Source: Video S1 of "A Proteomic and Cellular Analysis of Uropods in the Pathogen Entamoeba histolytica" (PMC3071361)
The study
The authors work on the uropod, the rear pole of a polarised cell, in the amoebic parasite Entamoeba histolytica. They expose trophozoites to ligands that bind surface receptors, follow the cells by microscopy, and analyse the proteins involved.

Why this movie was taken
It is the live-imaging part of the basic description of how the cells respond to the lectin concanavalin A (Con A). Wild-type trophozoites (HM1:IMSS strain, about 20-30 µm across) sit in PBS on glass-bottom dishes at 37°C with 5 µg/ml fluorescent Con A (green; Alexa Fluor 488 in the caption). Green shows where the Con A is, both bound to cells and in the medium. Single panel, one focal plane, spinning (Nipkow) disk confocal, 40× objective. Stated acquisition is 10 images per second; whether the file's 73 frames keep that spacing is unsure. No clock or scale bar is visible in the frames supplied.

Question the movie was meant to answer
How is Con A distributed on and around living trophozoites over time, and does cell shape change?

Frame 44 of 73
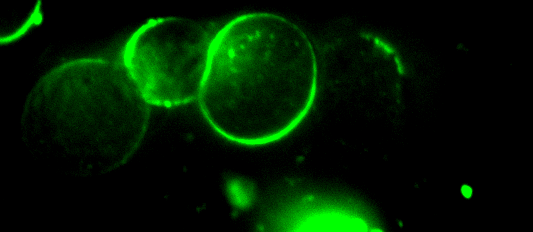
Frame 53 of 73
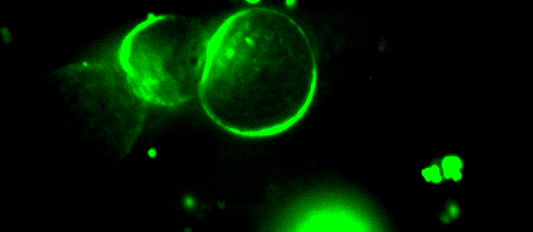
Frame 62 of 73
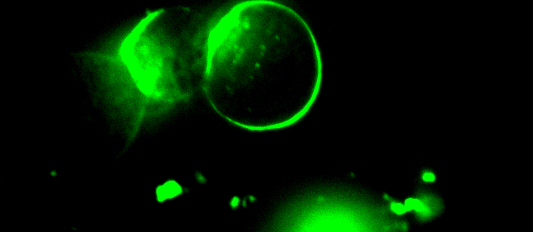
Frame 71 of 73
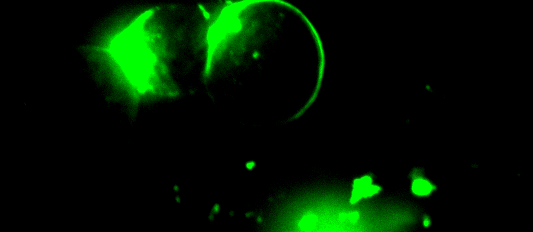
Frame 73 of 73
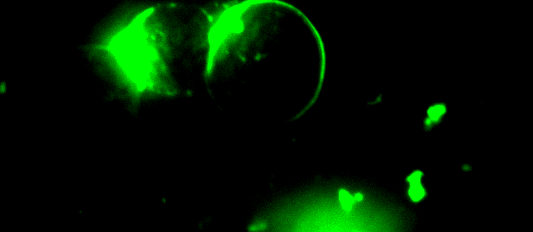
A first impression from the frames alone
Con A clears from beside the growing cap first, leaving a labelled arc on the far side. Seen: the rim dims first on the lower side near the small cell. The dim zone then extends along the lower margin, so that by 70-73 a nearly unlabelled stretch separates the polar wedge from an arc still labelled on the opposite flank. The second thick crescent, low on the cell at 44-54, seems to shift along the contour toward that flank before thinning. Inference: a single flow converging on the cap should clear the membrane farthest from it first, so this order is unexpected. Label may be swept one way round the perimeter, two caps may compete until one wins, or new membrane may be inserted beside the cap. The profile barely changes size, but a tilt could mimic part of this.

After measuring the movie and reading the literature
Off-centre clearing of Con A from one amoeba
In one amoeba the lectin label faded first along the lower edge and last on the far side, but the far-side label was still joined to the bright cap over the top, so this is best read as ordinary capping seen off-centre.

What could not be tested comes first: there is one cell, one focal plane, no repeat movie and no flow tracer, so the cause of the clearing is open.

Amoebae given Con A gather it into a rear cap. In this round cell the first reader saw the rim beside the cap clear before the opposite flank. The order is real in 1 of 1 cell: 80-150 degrees drops below half almost together in frames 64-66, then the dim edge creeps to 50 degrees at frame 68, 40 at 70 and 30 at 71, while the far flank stays labelled to the end. A stationary blob barely changes, so this is not display scaling. Saturation before frame 62 and zero clipping limit what 'first' and 'unlabelled' mean.

The arc, however, is not an island. It runs over the top into the wedge, as the kymograph and Fig. 1 show. There is one labelled domain and one gap, roughly opposite its middle. Taking the wedge as the cap's centre makes the order look odd; taking the whole domain makes it ordinary. In 2 of 2 other cells the dimmest point was also not exactly opposite the brightest. I put ordinary off-centre capping at about 55%.

The earlier shift of the lower crescent, 29 degrees in frames 45-62, is less clear than I first thought. Rim texture moved anticlockwise on both sides of the cap in frames 46-60, which simple convergence would not give. But that window was chosen afterwards, earlier steps were mixed, and a free registration found a turn of only about 8 degrees for the rim and 4 for the interior. Rolling explains about a quarter; surface sliding or unequal fading must supply the rest.

When clearing starts, the lower texture moves little and fades, and the flank loses label too. A tilt or focus change could do this: the cell shifts about 9 pixels and its neighbours leave focus. Yet the lower rim neither widened nor gained haze as it dimmed, which speaks against it, although clipping could hide haze. I leave it at about 20%. One-way sweeping (12%), membrane insertion (6%) and competing caps (5%) lack support but are not excluded.

The nearest paper is the source itself: it states that the front clears and the uropod fills, and Fig. 1B shows this very cell, but I found no comment on the order. Figs 2 and 6 show fixed cells without time order. Searches found no report of clearing order in Entamoeba. Low interest; an unsaturated z-series with sparse label would decide.

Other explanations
1. Tilt, lift or focus change removes the lower rim from the plane (about 20%). For: 80-150 deg dims within 2-3 frames in place; the centre rises from y 71 to 62 px in frames 59-65; the left and oval neighbours leave focus; a faint lower rim seems to return in late Fig. 1B panels. Against: the lower rim did not widen or gain haze as it dimmed (width 5.5 px in frame 60, 4.5 in 64-66, 3.8 in 68; inner haze 11 to 0), and the radius hardly changes. Clipping can hide haze and narrow a dim rim, so this is not excluded.
2. Label swept one way round the perimeter (about 12%). For: rim features on both sides of the cap moved one way in frames 46-60, and more than the interior. Against: motion slows before the clearing, and the flank loses label.
3. New unlabelled membrane beside the cap (about 6%). For: loss in place; the remaining lower contour lies 1-3 px outside the fitted circle late on, but from few rays (2.2-2.9 px from 5-9 rays at 60-100 deg in frames 70-73). Against: no clear local expansion, no membrane marker.
4. Two competing caps (about 5%). For: two rim maxima in frames 44-60. Against: the second thins without becoming a compact cap.
5. Bleaching or display scaling alone (about 2%): the loss is local and the blob stays bright.

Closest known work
PMC3071361 (opened, passages and Figs 1, 2, 6) is nearest: same cell, same event; clearing of the front and filling of the uropod are stated, and the order round the rim is displayed in Fig. 1B. Left as new: only the measured order, the continuity of the arc with the cap, and the small turn. PMC9986612 (opened, passages): Amoeba proteus membrane flow differs between dorsal and ventral sides; also non-axisymmetric, but a different species and no lectin capping. PMC12849310 (opened, passages): detached Dictyostelium have retrograde actomyosin flow while membrane components show no movement; no lectin cap. PMC3770602 (opened by keyword, no match; abstract read): Dictyostelium membrane label is not swept rearward; no crosslinking. PMC10217974 (opened, passages): Entamoeba motility and uropod background, cites myosin II in capping; nothing on clearing order in the passages read.

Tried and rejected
'The crescent shift is mostly rolling', held in my first draft, was withdrawn after free registration. The sector window 46-60 was chosen after seeing the data; steps from frames 31-43 were mixed, many clockwise (right +4 to +7, low up to +9), and the sum for steps starting at 43-61 was only -14 to -20 deg on the rim and -10 deg inside from 3 usable steps. A 2 px centre error alone gave -4 deg inside. One free-registration step (start 62) hit the edge of its search range. In-plane transfer of lower label to the flank was not supported. Vesicle tracks were mixed near the contact. Streak tracing merged different starts, so was not used. A first sector script failed. Cap position depends on definition: about 222 deg by interior haze, about 254 deg by rim integral; with the latter, gap and cap are 122-168 deg apart in frames 67-73, much like the other two cells. Real time was not established beyond the stated 10 images per second.

